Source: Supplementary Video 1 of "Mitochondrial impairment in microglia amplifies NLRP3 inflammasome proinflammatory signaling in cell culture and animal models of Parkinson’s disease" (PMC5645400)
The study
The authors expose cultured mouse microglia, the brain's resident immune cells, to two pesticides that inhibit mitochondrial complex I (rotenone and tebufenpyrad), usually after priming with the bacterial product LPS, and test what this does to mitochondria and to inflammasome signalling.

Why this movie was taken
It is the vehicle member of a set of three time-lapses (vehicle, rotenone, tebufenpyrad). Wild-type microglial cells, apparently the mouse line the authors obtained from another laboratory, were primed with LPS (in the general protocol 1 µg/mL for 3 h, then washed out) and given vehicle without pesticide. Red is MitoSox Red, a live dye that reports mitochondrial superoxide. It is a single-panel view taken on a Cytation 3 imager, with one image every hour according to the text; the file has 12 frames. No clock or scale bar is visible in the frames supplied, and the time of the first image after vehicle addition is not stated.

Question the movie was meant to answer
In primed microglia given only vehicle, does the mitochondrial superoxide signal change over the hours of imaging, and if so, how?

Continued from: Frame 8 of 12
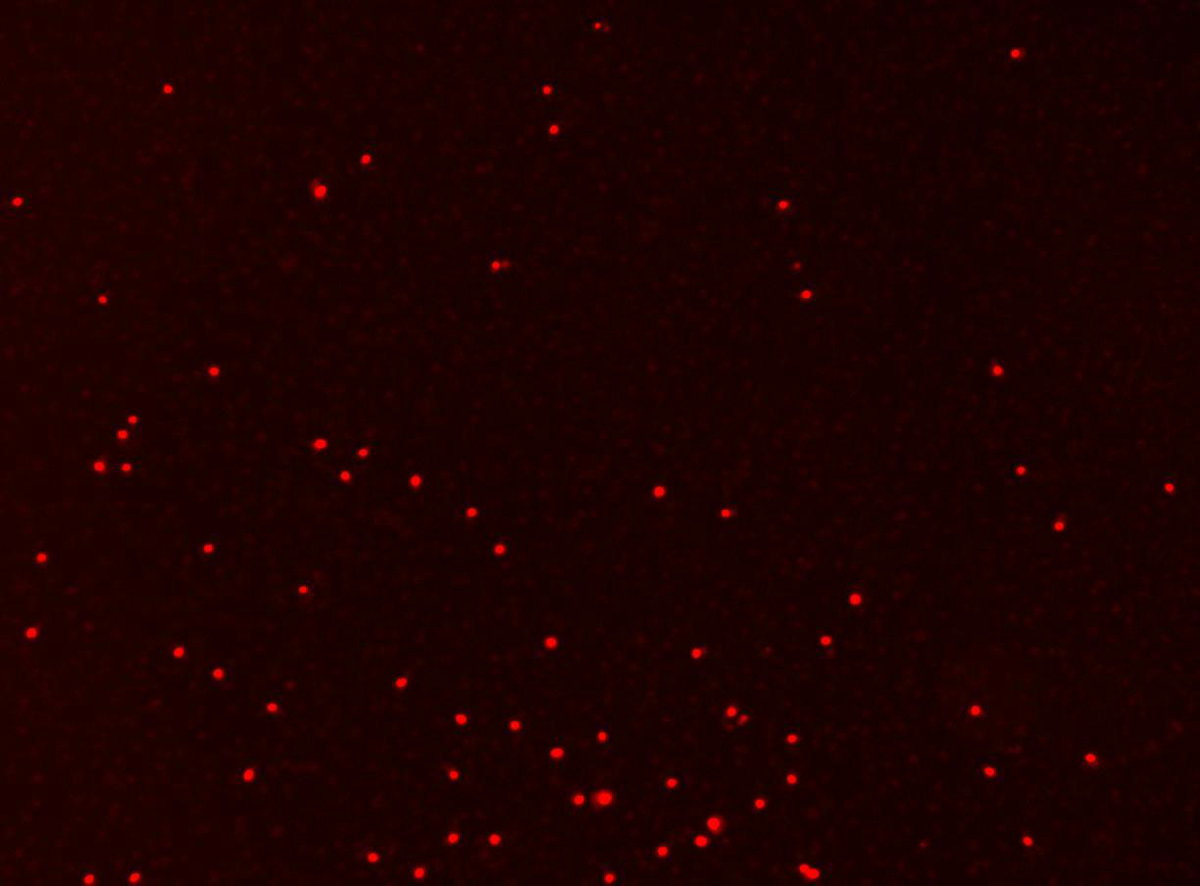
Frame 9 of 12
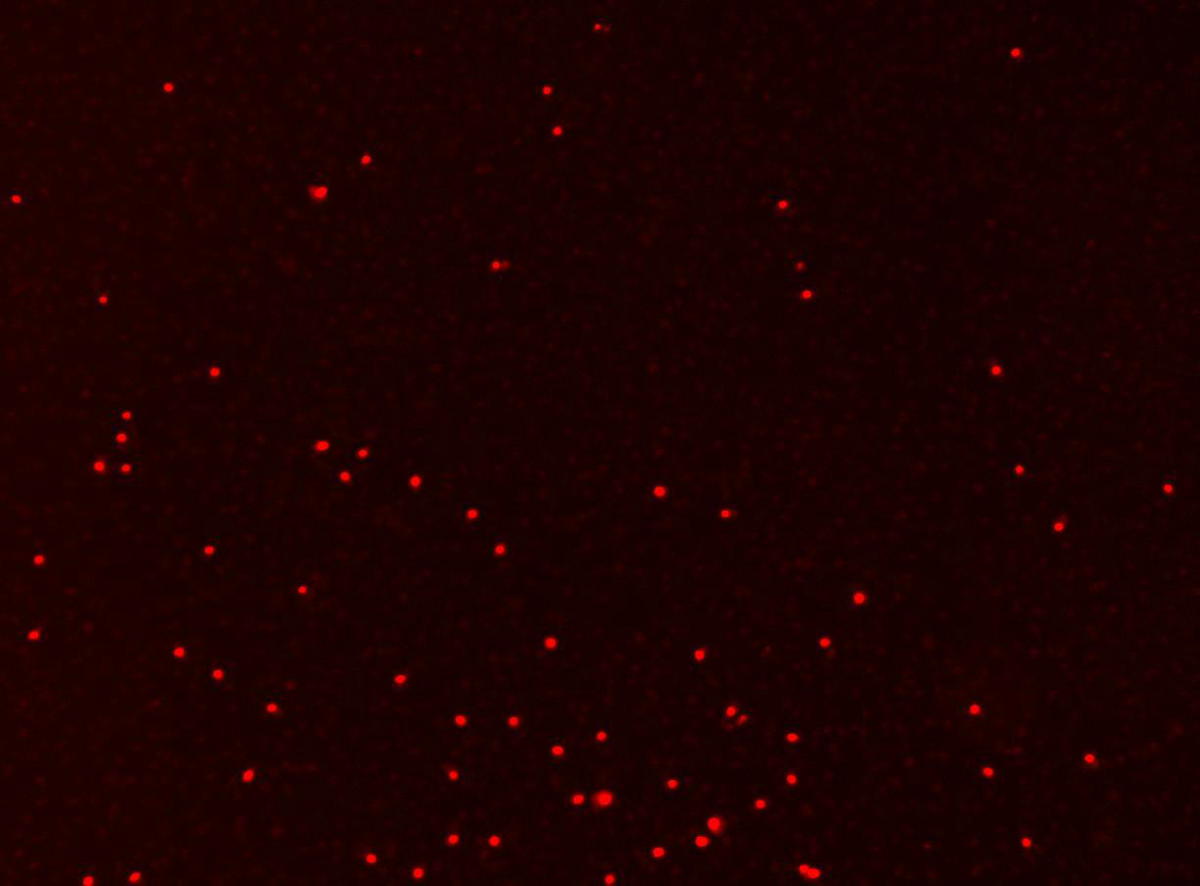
Strong superoxide signal returns to its plateau, with no cell newly crossing into it, while the weak signal of the surrounding microglia keeps climbing: nearly 1,400 faint cell-sized spots now stand above background. The upper-right graded riser also strengthens and is now about half as bright at its peak as the saturated bodies. The cell that joined in the lower left an hour ago stays in place at similar brightness. That makes it a lasting positive, whether it turned positive there or settled and attached. Last hour's addition was an isolated event and not the start of a wave.

In the close pair at the left, the smaller body moves by about half a body width and the gap to its partner widens, further supporting two separate bodies. The large upper-left positive changes to a broader, two-lobed outline. Blebbing in a dying cell would probably look like this, but so would rolling or two cells in contact. Other positives shift only slightly, in differing directions, so active migration is hard to find in this interval.

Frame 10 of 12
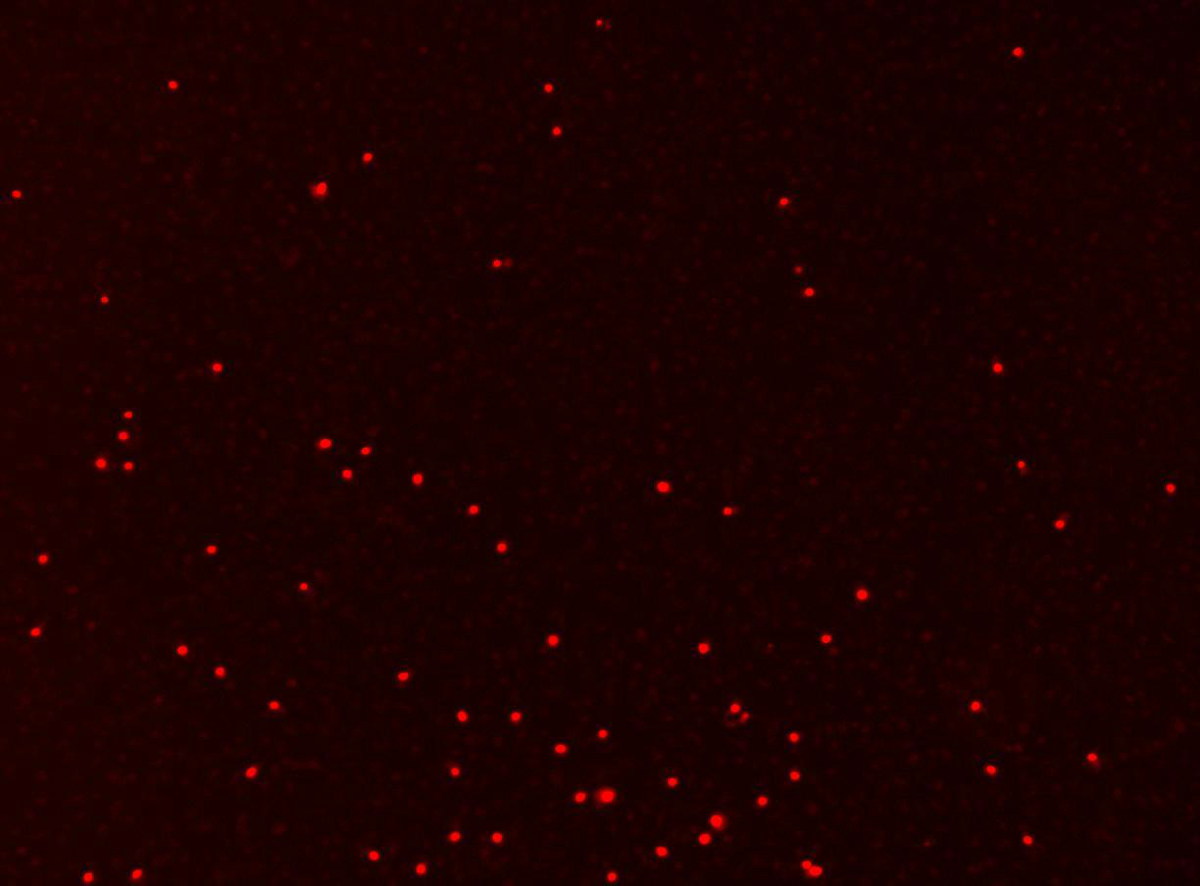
The vehicle-treated microglia gain a little more faint superoxide signal across the field, while the strongly stained set stays on its plateau: no cell newly crosses into it, none is lost, and the established positives show no clear brightening. The lower-left cell that joined two intervals ago also persists, with no new positives around it, so its change has not been followed by a local spread. Basal dye oxidation in many cells, uncoupled from the rare jumps to strong staining, remains the simplest reading.

The large upper-left positive loses its two-lobed outline and is again a rounded body with a dimmer side. This reversal weakens the earlier suggestion of progressive blebbing and fits rolling or a focus change better, although blebs can also retract. In the fragmenting cell of the lower right half, the lobe and fainter fragment still sit beside the bright body, so they are probably tethered or resting there.

The graded riser at the upper right moves by half a body width toward its brighter neighbour, against the small common drift, and holds the brightness it had reached. A few others shift individually too, which fits passive slippage or weak crawling.

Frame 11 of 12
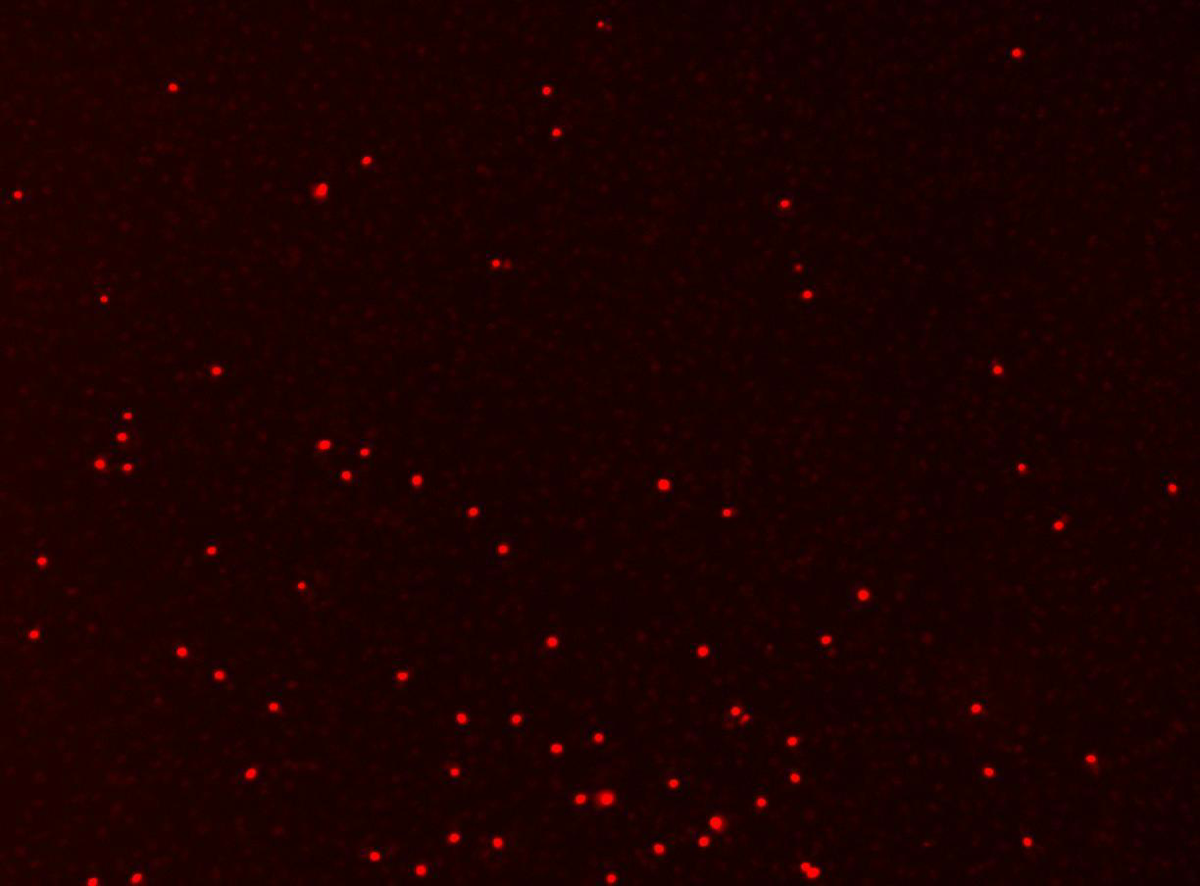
The faint superoxide signal of the wider microglial population is still inching up, with close to 1,500 weak cell-sized spots above background, while the strong set holds its plateau for a third interval since the isolated lower-left addition. No cell newly crosses into strong signal, none is lost, and no established positive clearly brightens. About ten hours into imaging at the stated rate, LPS priming plus vehicle has added only a handful to the roughly 65 strong positives present at the start. Most of the strong signal therefore predates the movie, although retained oxidised MitoSox cannot show whether those cells still make superoxide. The faint cells, by contrast, have gained their signal during the movie.

The graded riser at the upper right, which had moved toward its brighter neighbour, now lies slightly farther from it. This reversal argues against directed approach and fits passive jitter. One positive at the lower left edge and a few near the centre also shift by up to about half a body width in differing directions. The fragmenting cell keeps its lobe and fainter fragment beside it, so its breakdown, if real, is not visibly advancing.

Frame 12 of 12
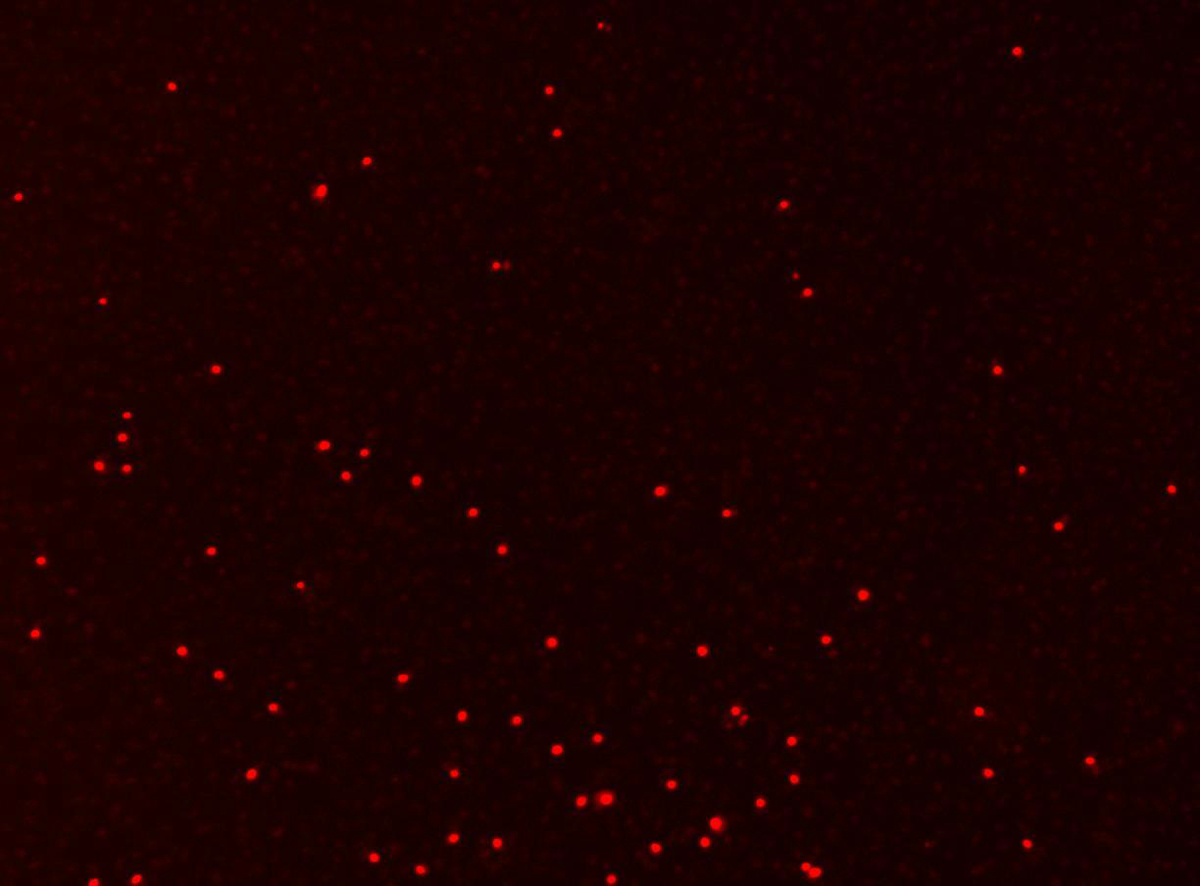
The vehicle-treated microglia end with two different records of superoxide. The strongly stained set is still on its plateau: over about eleven hours at the stated rate, six positives joined the roughly 65 present at the start, mostly early. The rest of the culture has gained a weak, field-wide signal, with about 1,500 faint cell-sized spots above background against fewer than 200 at the start. Primed cells without a complex I inhibitor therefore do accumulate oxidised MitoSox, slowly and at low level. Basal superoxide is the likely source, though other dye oxidation, including by repeated illumination, cannot be excluded. The strong positives do not brighten and have faded slightly in recent hours, along with the background. Saturation and retained dye hide what they are producing.

In the fragmenting cell of the lower right half, the lobe looks slightly more divided, but it stays beside the bright body. This fits continuing breakup only weakly, since a small rotation or focus change could produce it. The graded riser at the upper right moves back toward its brighter neighbour, and a central positive shifts by about half a body width, again consistent with passive jitter or weak crawling.

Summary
Microglia primed with LPS hold inflammasome components ready for a second signal; whether mitochondrial superoxide is needed for it is contested (PMC9098388). The movie shows only MitoSox staining, in two populations. Roughly 65 cells were strongly stained from the start, as compact, rounded bodies without a visible mitochondrial network. They were probably stressed or dying, with oxidised dye on nuclear DNA, though living high-superoxide cells remain possible. Taking frame 1 as 0 h and one frame per hour, two positives joined by about 1 h, two by 2 h, one by 3 h, none from 3 to 6 h, one by 7 h and none after. Established positives brightened by no more than about 8%, together with the background, and later faded slightly; none was clearly lost. Meanwhile the rest of the culture slowly emerged as faint cell-sized spots, from under 200 detectable at 0 h to about 1,500 at 11 h, still only a few per cent as bright as the strong bodies. Two positives travelled nearly three body widths on mostly steady courses, mainly from 1 to 6 h, then stalled; most others only jittered.

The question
Yes, the signal changes, slowly and weakly. Strong positives rose by six, or some 10%, and levelled off: frames 1 to 4 show most of this and frame 8 the single late addition. Faint signal across the field rose in every interval. In the companion rotenone and tebufenpyrad movies the same field-wide signal becomes roughly ten times stronger, with most cells plainly lit by frame 4, if imaging settings were the same. Those movies also open with some 20 to 40 bright bodies, so such bodies are not specific to vehicle, and they were present by the first image. Saturated cores, retained dye, possible dye oxidation by other routes and the unknown start time limit the reading.

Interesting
First, cells gained signal in two ways. The six strong newcomers appeared already bright, with no intermediate caught, while a faint body at the upper right climbed over about eight hours to half the peak of the strong ones. A rapid mitochondrial collapse, or loose cells settling, could give the jumps; steady basal superoxide could give the slow rise. Confident in the pattern, unsure of the cause. Test with imaging every few minutes, TMRM, a nuclear dye and a death marker.

Second, positives persisted for about 11 h without visible clearance, although microglia can engulf dying cells, and two of them travelled persistently. They may be living and crawling, carried on or inside an unlabelled neighbour, or sliding. Confident in the persistence and movement, unsure of the meaning. Test with a membrane label, annexin V and a pH-sensitive engulfment reporter.

Third, the faint rise needs no pesticide. It could be basal or LPS-raised superoxide, or dye oxidised by light or other oxidants. Confident that it occurs, unsure of the source. Test with unprimed cells, a superoxide scavenger, and wells imaged only at the end, counting all cells with a nuclear label.

